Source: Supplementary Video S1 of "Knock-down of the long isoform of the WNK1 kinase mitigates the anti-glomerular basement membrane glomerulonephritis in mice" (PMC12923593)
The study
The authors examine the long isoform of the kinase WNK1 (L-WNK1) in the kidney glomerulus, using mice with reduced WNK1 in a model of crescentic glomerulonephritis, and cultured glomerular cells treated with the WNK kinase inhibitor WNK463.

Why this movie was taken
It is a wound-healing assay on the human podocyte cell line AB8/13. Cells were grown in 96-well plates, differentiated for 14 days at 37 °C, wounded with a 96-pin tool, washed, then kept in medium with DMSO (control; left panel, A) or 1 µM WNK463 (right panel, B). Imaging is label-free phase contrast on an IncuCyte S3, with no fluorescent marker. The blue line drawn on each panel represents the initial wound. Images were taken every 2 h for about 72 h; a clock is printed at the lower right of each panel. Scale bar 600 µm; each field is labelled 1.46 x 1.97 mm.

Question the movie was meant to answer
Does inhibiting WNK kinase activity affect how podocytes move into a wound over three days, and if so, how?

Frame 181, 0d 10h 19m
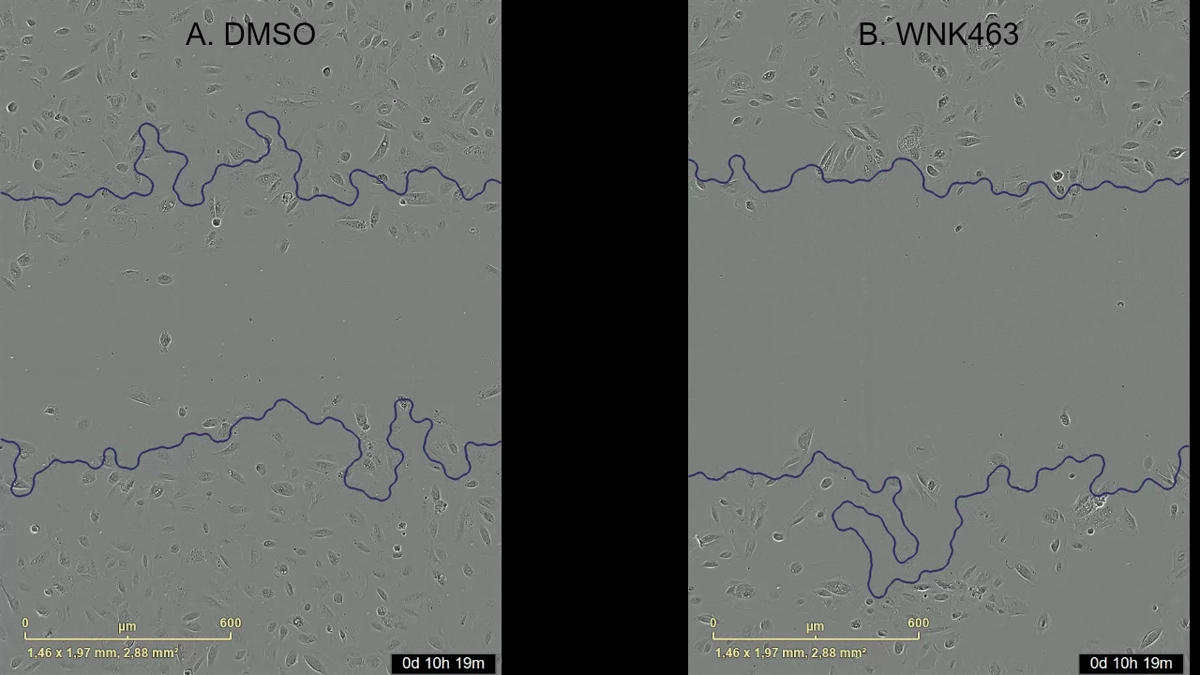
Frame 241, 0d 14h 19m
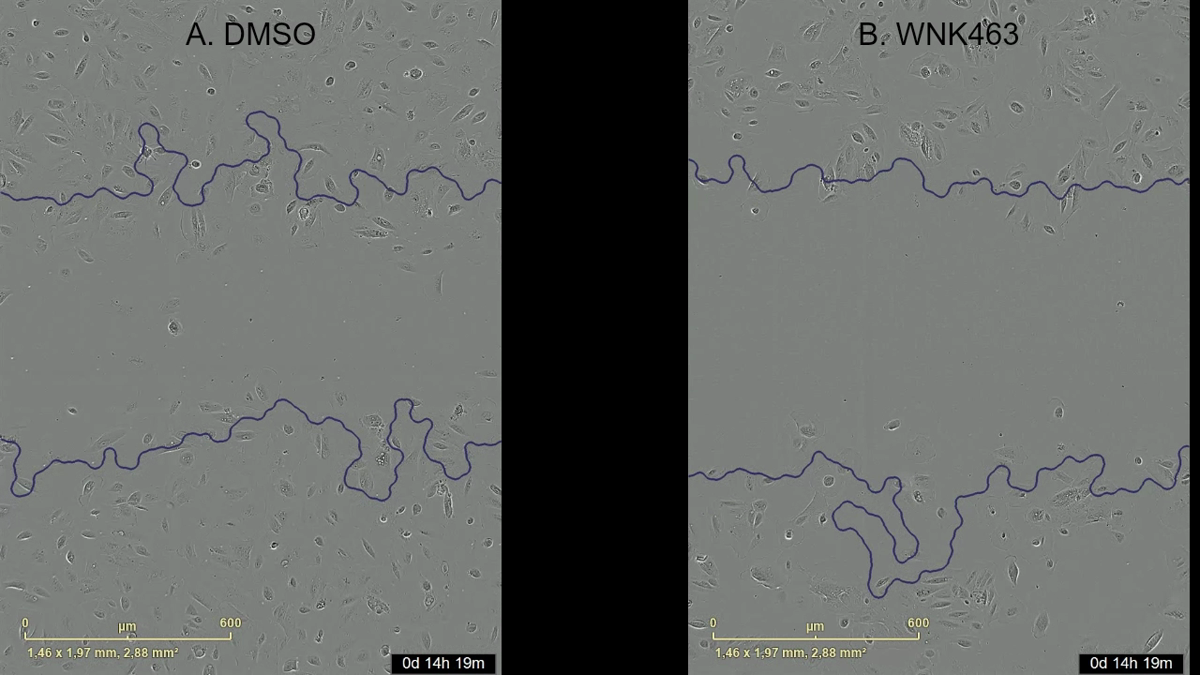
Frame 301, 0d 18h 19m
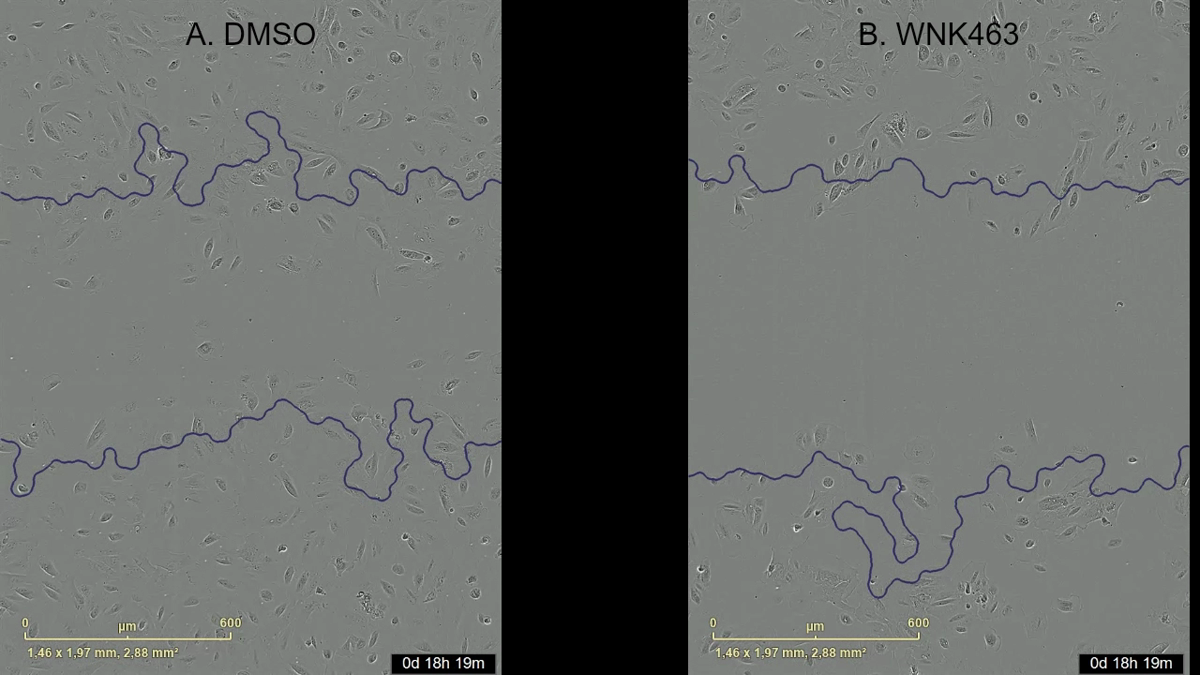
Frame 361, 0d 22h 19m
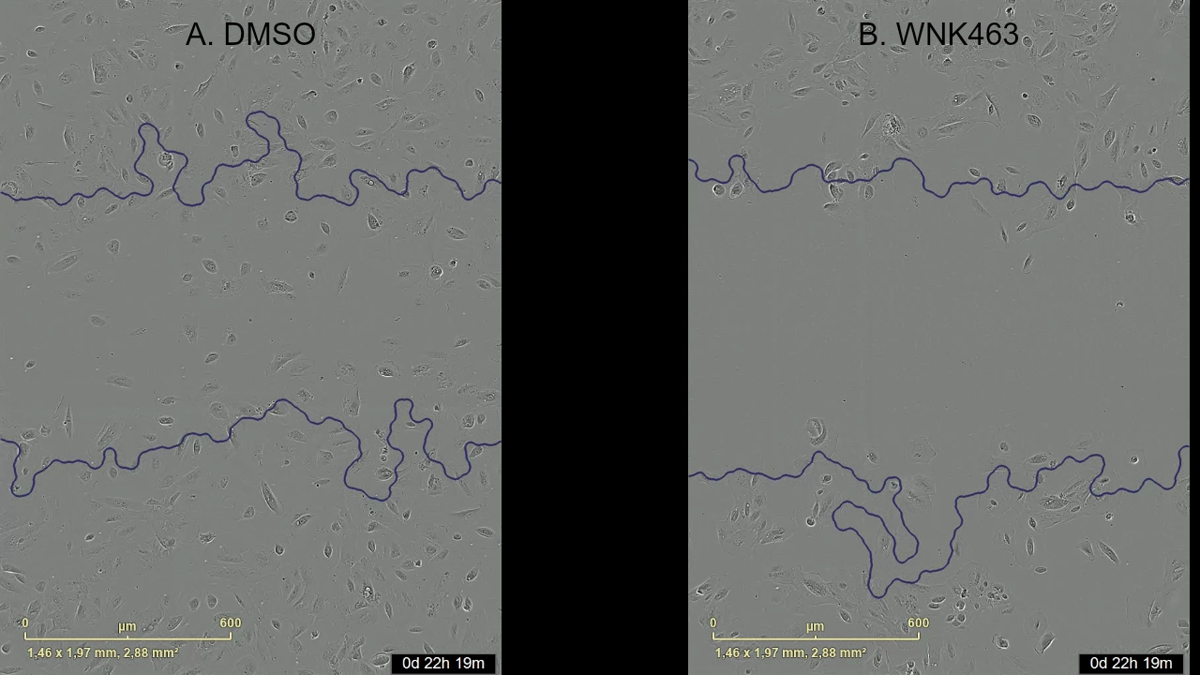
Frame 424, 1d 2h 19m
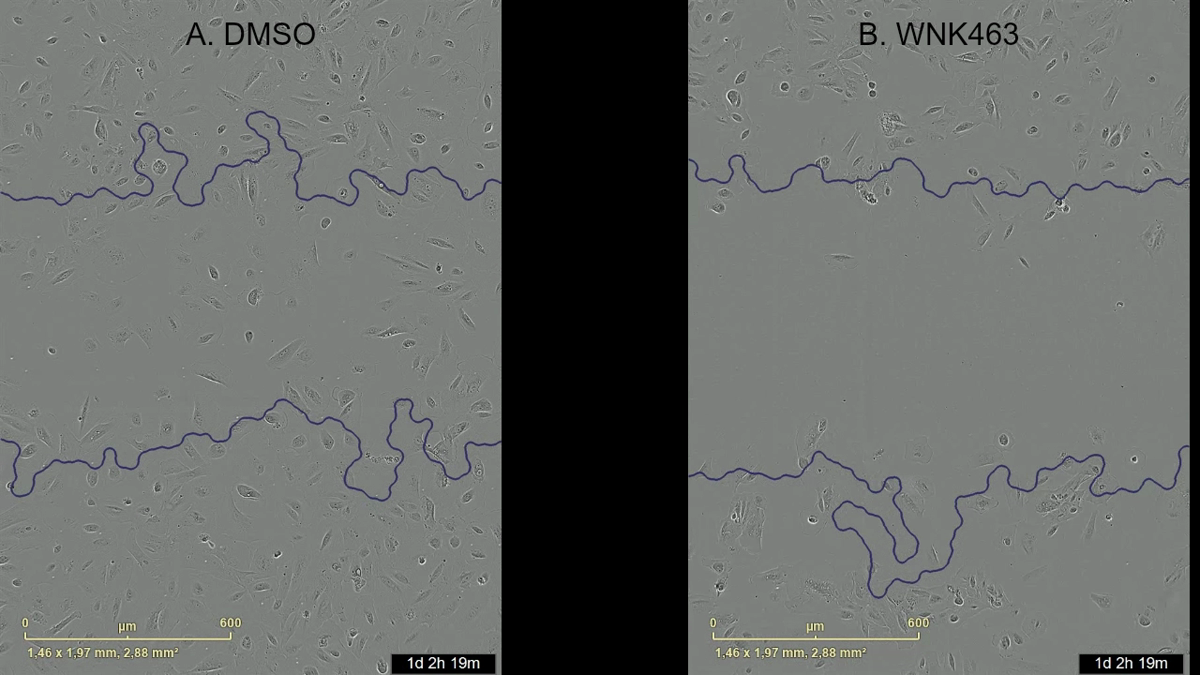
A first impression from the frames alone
Treated gap cover rises early, then plateaus from about 12 h. Frames: treated cells enter from both sides by 10 h, cover reaches about 7% near 12 h and stays at 7-9% for 60 h, while control cover rises to about 30% by 26 h and 45% at 72 h. A population that was only slower should keep filling at a lower rate. Inference: the early entry may be local respreading and one short advance by edge cells, followed by little recruitment; or the block may deepen with time; or entries may be balanced by cells slipping back, which was seen for several invaders. The time course separates these ideas better than the endpoint does.

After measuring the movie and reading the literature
WNK-blocked podocytes enter the wound, then entry stalls
In one well given a WNK kinase blocker, about 20 podocytes enter the scratch in the first half day and the filled area then barely grows for 60 hours, while the control keeps filling; the paper plots the same plateau without discussing its shape.

What is missing comes first. There is one treated and one control well, no wash-out or pre-treatment, and no signalling time course, so the cause of the plateau is untested. The one quantitative test of a simpler idea, a constant slow random walk, did not exclude it.

The plateau itself is real. Treated gap cover rises at 0.43% per hour for 12 h, then at 0.05% to 24 h and 0.014% to 72 h. Bodies in the gap go from 2 to 23 in 12 h and only to 27 by 72 h. The break appears at four of four thresholds and at equal depth from the edge, so the wider treated gap does not make it. The control also levels off after about 40 h, but only when its gap is as covered as its surroundings, about 48%; the treated gap stops at 12% beside about 40%.

Outside the wound, treated cells are less motile than control from the first hours, and become less so. Steps over 30 um in 2 h make up 103/339 at 0-8 h and 79/392 at 12-24 h, against 199/439 and 249/605 in the control. The fall is seen in both halves of the field and at three thresholds, and it remains when the first 4 h of flattening are left out. After 24 h the counted entries and exits are few and closer to balance. This gives moderate support to the first reader's ideas that the block deepens and that exits offset entries; early re-spreading near the edge probably contributes as well.

Several measurements go against a simple deepening block. Large steps recover to 160/593 at 52-72 h without renewed filling. Cells already in the gap do not slow in the same way, and they spread deeper. The constant-motility model predicts 35 cells at 72 h where 27 are seen, within about 1.5 counting SD, though it fails on the control. Body density outside falls more in the treated well, so supply may be thinner.

The paper contains the main finding. Fig. 6B plots confluence every 2 h for three passages, and its WNK463 curve reaches about 10% by 10-12 h and flattens near 13-14%. The text speaks only of slowed migration. The nearest other paper opened, PMC7884762, shows reduced podocyte wound filling with FK506 plus WNK463 at 18 h and with WNK1 siRNA. The parietal-cell movie does not repeat the shape, but its control is nearly static. What is left is a modest, one-well fall in motility outside the wound, with no tested cause.

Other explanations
1. Constant but slower random motility, with filling slowing as it must for a random walk (30%). Test: model fitted to 0-12 h predicts 18, 22, 29, 35 cells at 12, 24, 48, 72 h; observed 22, 23, 23, 27. The shortfall is about 1.5 counting SD, so not excluded; and the model fails for the control too (64 predicted, 106 observed). For: late recovery of large steps. Against: early fall in steps.
2. Early cover is re-spreading of edge cells (10% alone; likely contributor). For: the early rise is mostly within 100 um. Against: bodies in the gap rise 2 to 23, some clear of the line.
3. Thinner supply: near-edge bodies fall 130 to 86 per mm2 by 18-24 h and 74 at the end; control 127 to 112-113. Detector favours bright rounded cells, so loss and flattening are not separated (12%).
4. Gap width or threshold artefact (under 3%): break at 4 of 4 thresholds, at equal depth, and in Fig. 6B.

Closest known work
PMC12923593 (source, opened): same experiment and plateau, Fig. 6B.
PMC7884762 (nearest other paper; passages opened): cultured podocytes, scratch assay; at 18 h control covers 60%, FK506 85%, FK506+WNK463 (2 uM) 30%; WNK1 siRNA also reduces migration. Same direction; endpoints only in the passages read.
PMC3936893 (passages opened): WNK1 or OSR1 knockdown reduces TMZ-treated glioma migration; 5-h tracking, other cells.
PMC9411163 (passages opened): some effects of WNK463 differ between 2 h and 2 days in other cells; not migration.
Left as new after these: only the modest fall in steps outside the wound and the entry/exit balance, one well. Seven searches showed no WNK463 wound-kinetics paper; two search terms were broad, so absence is weak evidence.

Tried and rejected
Corrected on re-check: an earlier draft put the 8-h correlation peak at 9-13 h; it is for starts at 18-24 h. It also said fitted diffusivities agree within uncertainty; no uncertainty was computed, so this is withdrawn. Raw frame differences (treated 4.3 to 2.7) mix cell number with motion. The diffusion model misfits the control and cannot carry the argument. Removing static detections could drop truly still cells; a check repeats the steps without that removal and finds the same fall. PEC movie: HB-EGF and HB-EGF+WNK463 cover were similar in my measure (20.9 and 19.2%), unlike the means in Fig. 6D; not pursued.

